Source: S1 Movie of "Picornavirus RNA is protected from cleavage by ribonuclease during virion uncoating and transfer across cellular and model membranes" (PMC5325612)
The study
The authors ask how poliovirus and a related virus get their RNA genome across a membrane, and whether the RNA is exposed to RNase on the way. They use infected cells and a cell-free model: artificial liposomes carrying the poliovirus receptor ectodomain on their surface.

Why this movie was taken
It is the real-time test in the cell-free model; no cells are filmed. Poliovirus type 1 (Mahoney) is bound to receptor-decorated liposomes (extruded through a 2 µm filter) settled on a slide and warmed gradually from room temperature to 42°C over a time course of about 20 min. RNase A is in the medium outside the liposomes. Green: YoPro-1, a dye that fluoresces more on binding nucleic acid, loaded inside the liposomes and also present outside. Red: labelled beads used as focusing aids. HiLo TIRF microscopy, 100x objective, 0.25 s exposures; no clock or scale bar in the frames. The last several frames show a separate field, imaged to assess photobleaching.

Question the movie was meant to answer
Does the YoPro-1 signal change as the virus-liposome complexes are warmed, and if so, when and where?

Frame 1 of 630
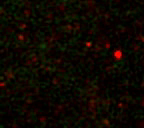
Poliovirus particles here sit on the receptor-bearing outer face of liposomes, which stand in for the endosomal membrane the virus must cross in a cell. Each capsid holds one single-stranded RNA genome of about 7,500 nucleotides. In other work, the receptor near body temperature lowers the barrier to converting the stable 160S virion into the expanded 135S particle, which externalizes VP4 and the N-terminus of VP1; these insert into the membrane and anchor the capsid there (PMC8545138). The RNA later leaves, and an empty 80S shell remains.

Warming should trigger this sequence, and the experiment asks where the RNA goes. YoPro-1 is on both sides of the membrane, but RNase A is only outside. RNA released into the medium should be digested, whereas RNA passed directly into the lumen should survive and hold a lasting signal. Dye entering a loosened capsid could also brighten, so a rise alone would not prove translocation.

At room temperature the genomes appear still enclosed: YoPro-1 gives only weak, patchy signal near background. One small faint patch stands out from it, possibly a liposome carrying dye. The strong compact spots are focusing beads, not virus. Neither membranes nor capsids are labelled, so this frame cannot show which liposomes carry virus; it supplies the baseline.

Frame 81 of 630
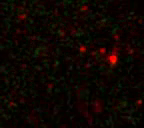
The virions show no sign of genome release yet: YoPro-1 stays weak across the liposome field, and no spot brightens steadily. The signal is not mere flicker, however. Several faint patches, including the one visible at the start, keep their places relative to the beads as the whole field drifts, so they probably mark settled liposomes holding some dye. They are a baseline against which RNA release would have to stand out.

This is still early in the warming. Most particles are probably below the temperature at which uncoating becomes fast, because in other work genome transfer into receptor-bearing liposomes was absent at room temperature and about half as large at 35 as at 37 °C (PMC8545138). The silence does not show that capsids are unchanged. Some may already be expanding and inserting VP4 and the VP1 N-terminus into the membrane, a step this dye need not report while the RNA remains enclosed. RNA lost to the outside could also be digested too quickly to leave a lasting signal.

What the interval does show is that dye, receptor and virus together give only a faint, steady signal at these lower temperatures.

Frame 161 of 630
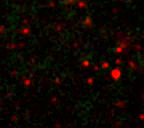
The viral genomes still appear to be shut inside their capsids, or at least out of reach of enough dye to be detected: no liposome-sized YoPro-1 signal rises and stays up through this further stretch of warming. A hazy patch appeared and was gone by the next sampled moment. It carried bead-channel signal as well, so it was probably something drifting through the focal plane rather than RNA filling a lumen. One bead site now shows a little YoPro-1 signal, but it has to persist before it counts as release.

More beads are now in sharp focus than before, so poor focus is a less likely reason for the silence. The simplest reading is that most virions have not crossed the barrier to RNA release. Conversion to membrane-anchored 135S particles may still be under way unseen, since 135S retains its RNA. Release outward followed by rapid RNase A digestion also cannot be excluded.

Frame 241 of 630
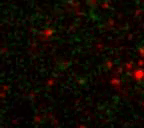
The first poliovirus genomes may be becoming accessible to YoPro-1 at the very end of this stretch. The dye signal stays flat for most of it, then begins a small rise across the liposome field, reaching roughly a quarter to a third above its earlier level. If the frames are evenly spaced over 20 minutes, the rise starts at about 7 minutes. It continues as the beads lose focus, so sharper focus does not explain it.

Most genomes still appear to be enclosed, since no single liposome yet stands out as a bright spot that builds and holds. Several faint patches keep the same place relative to the drifting beads, as one has since the beginning; these are probably settled liposomes that already carried dye, not fresh RNA.

The mixed bead-site signal flagged earlier faded. Another bead site shows YoPro-1 intermittently and again now, but focus has softened, so it remains only a candidate.

The weak rise could be RNA reaching lumens, or dye entering capsids that are expanding to 135S. Warming may also alter dye distribution or background. Outward releases could still be lost to RNase A.

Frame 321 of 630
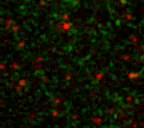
Virus RNA is probably becoming accessible to YoPro-1 at many places, because the rise that had just begun now accelerates: the dye signal across the liposome field roughly doubles over this interval, and more, brighter patches lie between the beads. Focus cannot be the cause, since the mean signal keeps climbing while the beads blur and sharpen.

A gradual rise at many sites fits a population of capsids crossing the uncoating barrier at different moments as they warm. If RNA is entering lumens, shelter from RNase A would let the signal accumulate. Dye entering expanded, still-full capsids could give the same early rise.

Individual sites can begin to be followed as the field drifts. Two small sites beside a lower bead, both at background earlier, climb slowly and stay up, and another a little below the upper bead group brightens near the end. These are better candidates than the faint patches present from the start, although they are still weak.

Several beads also show more YoPro-channel signal, so part of the increase may be general background. Whether the signal becomes concentrated in liposomes and persists will help separate these possibilities.

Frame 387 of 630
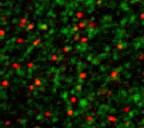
More poliovirus RNA is probably becoming accessible to YoPro-1 in this interval, which contains the steepest part of the rise, and much of the signal is now held at discrete sites. The mean signal grows by about four fifths, including while the beads are blurred, so the sharper focus now can explain only part of the gain in contrast. Two sites flanking a lower bead, first faintly visible earlier, brighten strongly. One climbs slowly throughout; the round one roughly triples within less than a minute near the end, if frames are evenly spaced. A patch near the field's edge also keeps its place among the drifting beads while brightening.

Most of these sites climb over minutes, not in single jumps. In other work, individual polioviruses took on average 3.7 minutes to pass RNA into such liposomes at 37 °C (PMC8545138), so this pace fits slow transfer as well as different start times.

Signal that builds and stays put is hard to reconcile with naked RNA released into RNase A. It fits genomes sheltered in liposome lumens. Dye entering expanded capsids that still protect their RNA would look similar, however, and unlabelled membranes leave the site unproven. Some mixed spots carry bead signal too, so I would not count them as release.

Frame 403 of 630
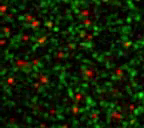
The rise in dye-accessible RNA is levelling off here: the mean YoPro-1 signal hardly changes over this interval, after climbing for several minutes. Either most capsids able to release RNA at this stage have done so, or further gain is being balanced by loss, such as bleaching. The signal already gained is retained, which fits RNA shielded from RNase A.

The field looks more punctate mainly because focus changes. A compact spot beside one of the mixed bead sites seems to appear, but a broader, weaker patch was already there and had been brightening earlier; it sharpens as the beads soften. I therefore would not read it as one virion releasing its genome. Such a fast onset would also be unusual, because in other work single polioviruses took on average 3.7 minutes to transfer RNA at 37 °C (PMC8545138).

The patch near the field's edge persists and ends bright and compact, which strengthens it as a candidate for retained RNA. The round spot beside the lower bead also survives but spreads and becomes irregular, probably with the same change of depth. Whether the RNA is in a lumen or still within a dye-permeable capsid remains unresolved.

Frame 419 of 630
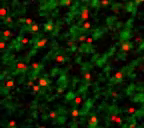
Sheltered viral RNA remains a plausible source of the YoPro-1 signal, but this interval shows no clear new release, and the overall signal stays on its plateau. The sites keep their signal through most of it; then the beads snap into sharp focus and many compact spots soften into broader patches at once. Uncoating or RNA digestion would not be expected to change unrelated sites so synchronously, so a shift in focal plane is the likelier cause.

The compact spot beside the mixed bead site persists until that shift and then dims into a broader patch. It probably lies at a different depth from the beads. RNA loss at that site is possible but cannot be separated from defocus.

Several broader patches, including the one near the field's edge, stay in place across the shift. They fit dye-bearing liposomes, perhaps with protected RNA inside, better than freely diffusing RNA. Dye-permeable capsids also remain possible.

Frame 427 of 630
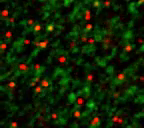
The YoPro-1-bound material, possibly sheltered viral RNA, was not lost at the last shift, because compact spots return all over the field within a frame or two and then soften together again a few frames later. The compact spot beside the mixed bead site follows the same cycle. Genome release cannot reverse like this, and RNA digested by RNase A would not come back. Focus moving between two depths explains it: these sites lie at a different height from the beads, probably on or in settled liposomes.

Two patches flanking a lower bead, and the one near the field's edge, stay put at both focal depths, changing mainly in sharpness and shape. That persistence fits RNA or dye held in one place by liposomes, or RNA still inside dye-permeable capsids. No new site brightens and holds in a way that focus cannot explain, so this interval supports retention of signal but not fresh uncoating.

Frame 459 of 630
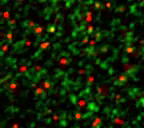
The YoPro-1-bound material, possibly protected viral RNA, is retained over this stretch, with no clear new genome release. Compact sites sharpen, dissolve together into haze and then return, again as expected from focus cycling rather than uncoating or digestion.

The two sharp views are the fair comparison. The spot beside the mixed bead site, another just below an upper bead and the patches flanking the lower bead reappear in the same places relative to the beads. The patch on the far side of that bead may be slightly brighter, but by no more than focus could explain.

If the frames are evenly spaced, these sites have lasted about a minute. RNA exposed to RNase A would probably be degraded in that time, so shelter in a lumen or a dye-permeable capsid fits better. Dye-loaded liposomes without viral RNA could persist too. The flanking patches fade almost completely in the deepest blur, so their earlier persistence at two focal depths was weaker evidence than I suggested.

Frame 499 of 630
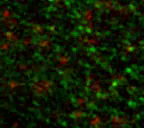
The YoPro-1-bound material still looks protected, and no new genome release is clear. The compact spot beside the mixed bead site and the patch on the far side of the lower bead fade into haze and return twice more at the same places. If frames are evenly spaced, both have now lasted more than three minutes, long enough that RNA exposed to RNase A would probably be lost. A lumen or a dye-permeable capsid could shelter it, though a dye-loaded liposome without viral RNA remains possible.

Focus then moves farther: YoPro-1 sites sharpen as the beads soften, and finally both lose contrast. The mean signal barely falls as they do, so the sites are blurring and their RNA is not being digested. This supports sites sitting at a range of depths on settled liposomes.

One compact spot beside a right-hand bead looks newly bright in YoPro-1, but it arrived carrying bead signal, so I would not count it as uncoating. Others remaining at this depth need to persist before they suggest release.

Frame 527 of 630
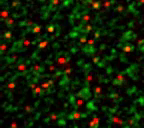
The YoPro-1-bound material was not lost when the field dimmed. Its signal returned within a few frames as the beads refocused, so the earlier fading was defocus rather than RNA digestion. The patch on the far side of the lower bead is present throughout, compact at one depth and broader at the other, which still fits RNA held in a lumen or a dye-permeable capsid. A broad, weak patch among the beads on the opposite side fills in when the beads are sharp and breaks into a partial rim between. It may be a large dye-bearing liposome, but it gives no sign of fresh uncoating.

Comparing the views with sharp beads, a patch just above the lower bead is stronger at the end. It is a candidate for newly accessible RNA, but a compact spot was already there between them, so focus could explain the gain.

The spot below an upper bead now appears to coincide with bead signal, so I no longer count it as evidence of retained RNA.

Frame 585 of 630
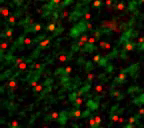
The YoPro-1 signal of the field as a whole is now fading slowly, by roughly a sixth over this interval, beyond its swings with focus. The sites stay in place, so slow bleaching is more likely than RNA loss at scattered liposomes, though gradual RNA breakdown or dye leakage cannot be excluded.

One small cluster in the upper middle of the field does not follow that decline. Early on it is one compact spot with weaker signal beside it. A neighbouring site within it then brightens and holds through several views before the sites merge into one broad patch as the beads sharpen. The cluster's total signal stays about level while its surroundings dim, so focus is a less complete explanation than usual. Poliovirus RNA may have become newly accessible there, offsetting the general loss.

Several virions on one liposome, or neighbouring liposomes, could be uncoating here. If frames are evenly spaced, the raised signal lasts about a minute, which fits RNA shielded from RNase A in a lumen or a dye-permeable capsid. A dye-loaded liposome shifting in depth could mimic it.

The patch beyond the lower bead persists, again favouring retention. The one just above that bead has weakened, so I withdraw it as a release candidate.

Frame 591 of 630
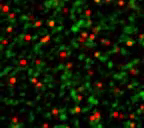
The YoPro-1-bound material, possibly protected viral RNA, is retained through this short interval, with no clear new genome release. Signal across the field softens to haze, then returns and sharpens into many compact spots while the beads soften. If frames are evenly spaced, this takes only about ten seconds. Unrelated virions are unlikely to uncoat in such unison, and RNA destroyed by RNase A would not come back, so a focus shift is the simplest cause.

The upper-middle cluster fades with its neighbours, then resolves from a broad patch into a bright spot with an elongated one beside it. Its earlier merging was therefore probably optical, not RNA spreading through a lumen. It remains a candidate for several virions on one or adjacent liposomes.

The patch beyond the lower bead also recovers in place, again favouring retention in a lumen or dye-permeable capsid, or simply a dye-loaded liposome.

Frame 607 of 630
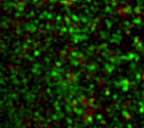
Liposomes that had probably not been under the beam also carry abundant YoPro-1-bound material, so the signal does not seem to depend on illumination. In the original field, the upper-middle cluster and the patch beyond the lower bead hold their places without a clear new release, then all sites blur together as focus is lost. The pattern that follows matches none of the earlier beads or sites, so this is almost certainly the separate field used to check bleaching. The change is not a burst of uncoating.

Its many compact sites look brighter than most earlier ones. If the comparison is fair, bleaching had been hiding part of the rise in the first field, and light damage to capsids or membranes is a less likely cause of that rise. Widespread signal in RNase A still fits RNA protected in lumens or dye-permeable capsids. However, this field has no room-temperature baseline and lacks sharp beads, so different focus or liposome density could also explain its brightness.

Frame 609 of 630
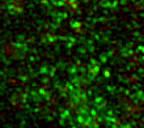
Sheltered, YoPro-1-bound material, possibly viral RNA, appears common across the liposome preparation rather than limited to the spot first filmed. Almost every site is replaced within a frame or two. Uncoating or RNase A digestion could not rearrange unrelated sites that abruptly, so the view has almost certainly moved to yet another area. I therefore overstated that the previous view was the bleaching-check field: it may have been one of several areas, or a position passed during the move.

The new area again has many compact sites and is somewhat brighter overall, by about a tenth, with a haze around its central group. That may reflect denser or deeper liposomes here and cannot be read as a gain of RNA. Many such sites fit RNA kept from RNase A in lumens or dye-permeable capsids on many liposomes, though dye-loaded liposomes remain possible. One patch has a hint of a rim with a compact spot on it, perhaps a liposome outline, but it is close to noise. The bright spot beside it carries bead signal, so it is not evidence of release.

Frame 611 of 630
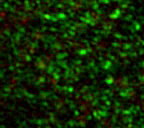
Compact YoPro-1-bound sites, possibly sheltered viral RNA, turn up again in what is probably yet another part of the liposome layer. Nearly every site is replaced within two frames, and no single shift of the previous pattern accounts for the new one, so the view has most likely moved rather than many virions having uncoated or lost RNA together. Liposomes drifting freely past the focal plane could contribute.

The broad haze around the earlier central sites is gone, leaving scattered compact spots on a darker background. That probably reflects different local liposome density or depth, not RNA digestion. A bright spot here again carries some bead signal, so it is not evidence of release.

Repeated areas with similar sites support widespread retention in lumens or dye-permeable capsids, with dye-loaded liposomes still possible. Because no site can be followed across the change, neither bleaching nor RNA persistence can be judged here, and the suspected liposome outline noted earlier cannot be confirmed.

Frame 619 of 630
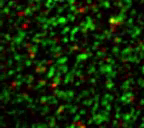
Many liposomes in this fresh area hold their YoPro-1-bound material, possibly sheltered viral RNA, with no clear new release or site loss. The bright central site, the branched patch above it and two sites toward the right edge keep their arrangement, with only a small common drift. These sites were already recognisable in the previous view, so this is the same area and is probably the separate field used to check bleaching.

As the beads sharpen, several sites broaden, and the central one shows a faint curved tail. That probably reflects focus, though arcs could trace parts of liposome edges. The site with strong bead signal is still not evidence of release.

If frames are evenly spaced, about fifteen seconds have passed. The fixed pattern argues against rapid RNA loss, but the mean signal slips by about 5%, which could be early bleaching of newly lit dye or a change of focus. Abundant signal in a probably less-illuminated area fits RNA protected in lumens or dye-permeable capsids, with dye-loaded liposomes still possible.

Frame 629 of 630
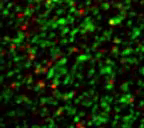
The YoPro-1-bound material, possibly protected viral RNA, is still held on or in these liposomes as the movie ends, with no clear new release or loss. The central elongated site, the branched patch above it and the curved chain of spots beside that patch keep their arrangement while the beads fade and then sharpen. The central site's faint tail weakens and partly returns, so I would no longer read it as a liposome edge. The elongated YoPro-1 signal beside the brightest mixed bead also persists, but lies too close to the bead to count as release.

If frames are evenly spaced, this area has now been watched for about half a minute. Its mean signal has fallen by nearly a tenth, mostly early, then levelled. This is too brief and too dependent on focus to measure bleaching, but it leaves room for it.

Overall, YoPro-1 signal began to rise after about a third of the warming series, levelled off at about two thirds, and stayed at fixed sites despite external RNase A while slowly fading. That fits capsids uncoating at different moments and delivering RNA into lumens, but dye-permeable capsids cannot be excluded from these images alone, and some signal may come from dye-loaded liposomes.

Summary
Poliovirus bound to its receptor on liposomes is warmed until the capsid should expand, anchor in the membrane and release its RNA. In other work this passes through the 135S particle to an empty 80S shell. RNase A outside should destroy RNA released into the medium, whereas RNA in the lumen should survive and hold YoPro-1.

If frames are evenly spaced over about 20 minutes, YoPro-1 stayed weak for roughly the first 7 minutes, with genomes apparently enclosed; a few faint patches moved with the beads, probably settled liposomes carrying dye. Signal began to rise near frame 227 (7 minutes), was half-way up by about frame 330 (10.5 minutes) and levelled off by about 385–420 (12–13 minutes), at roughly five times its displayed baseline. It was held at many discrete sites, whose pattern then stayed largely fixed relative to the beads for about six minutes, while the mean faded by about a quarter. Sharp swings in spot contrast were synchronous and reversible, so they reflected focus, not release or digestion. Other areas viewed from about 19 minutes (607–629) held abundant, brighter signal. The rise fits virions uncoating at different moments into sheltered space, but no single release event was secure.

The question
Yes, YoPro-1 increased with warming. "When" is fairly clear in frames: flat to about 220, steepest between about 320 and 370, plateau from about 385, then a slow decline. Temperature is not displayed, so no threshold can be read. "Where" is less clear: signal concentrates at local, lasting sites among the beads, probably on or in liposomes, but membranes and capsids are unlabelled. Most bright late sites were near background earlier, and the early and late patterns differ, so simple pre-loading with dye does not explain most of them; liposomes settling later or a change of depth could contribute. Persistence despite RNase A favours protected RNA, yet dye-permeable capsids could look similar. The brighter separate areas suggest that bleaching did not create the rise and may account for the late fading, though different liposome density or focus could also make them brighter. No unheated or virus-free control appears here. In a later study of the same kind with another dye inside the liposomes, signal did not rise without virus or at room temperature (PMC8545138).

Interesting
1. The signal stays compact or irregular rather than filling smooth discs (387, 459, 629). RNA may remain near its entry site, perhaps tethered to a capsid, or the liposomes may be small. Low confidence, because focus alters shape. Labelling capsids and membranes and measuring RNA mobility would test this.

2. Individual sites also climb slowly. Across about 70 trackable sites, the rise typically took two to three minutes, with half-rise times spread over about two minutes. So the gradual population curve may combine unsynchronised starts with slow transfer at each site; single polioviruses took on average 3.7 minutes at 37 °C after a lag of 5.6 minutes (PMC8545138). Moderate confidence in the slow rise, low in the cause, since temperature also ramps, neighbouring sites overlap and each site may hold several virions. A rapid jump to fixed temperature and one virion per liposome would separate these.

3. A cluster in the upper middle of the first field held its total signal while its surroundings faded by about a sixth (527–585). Several virions might uncoat on one liposome, perhaps because early membrane insertion by one helps its neighbours. Very low confidence, since chance clustering or depth could explain it. Varying virus per liposome and comparing neighbouring release times with random expectation would test it.

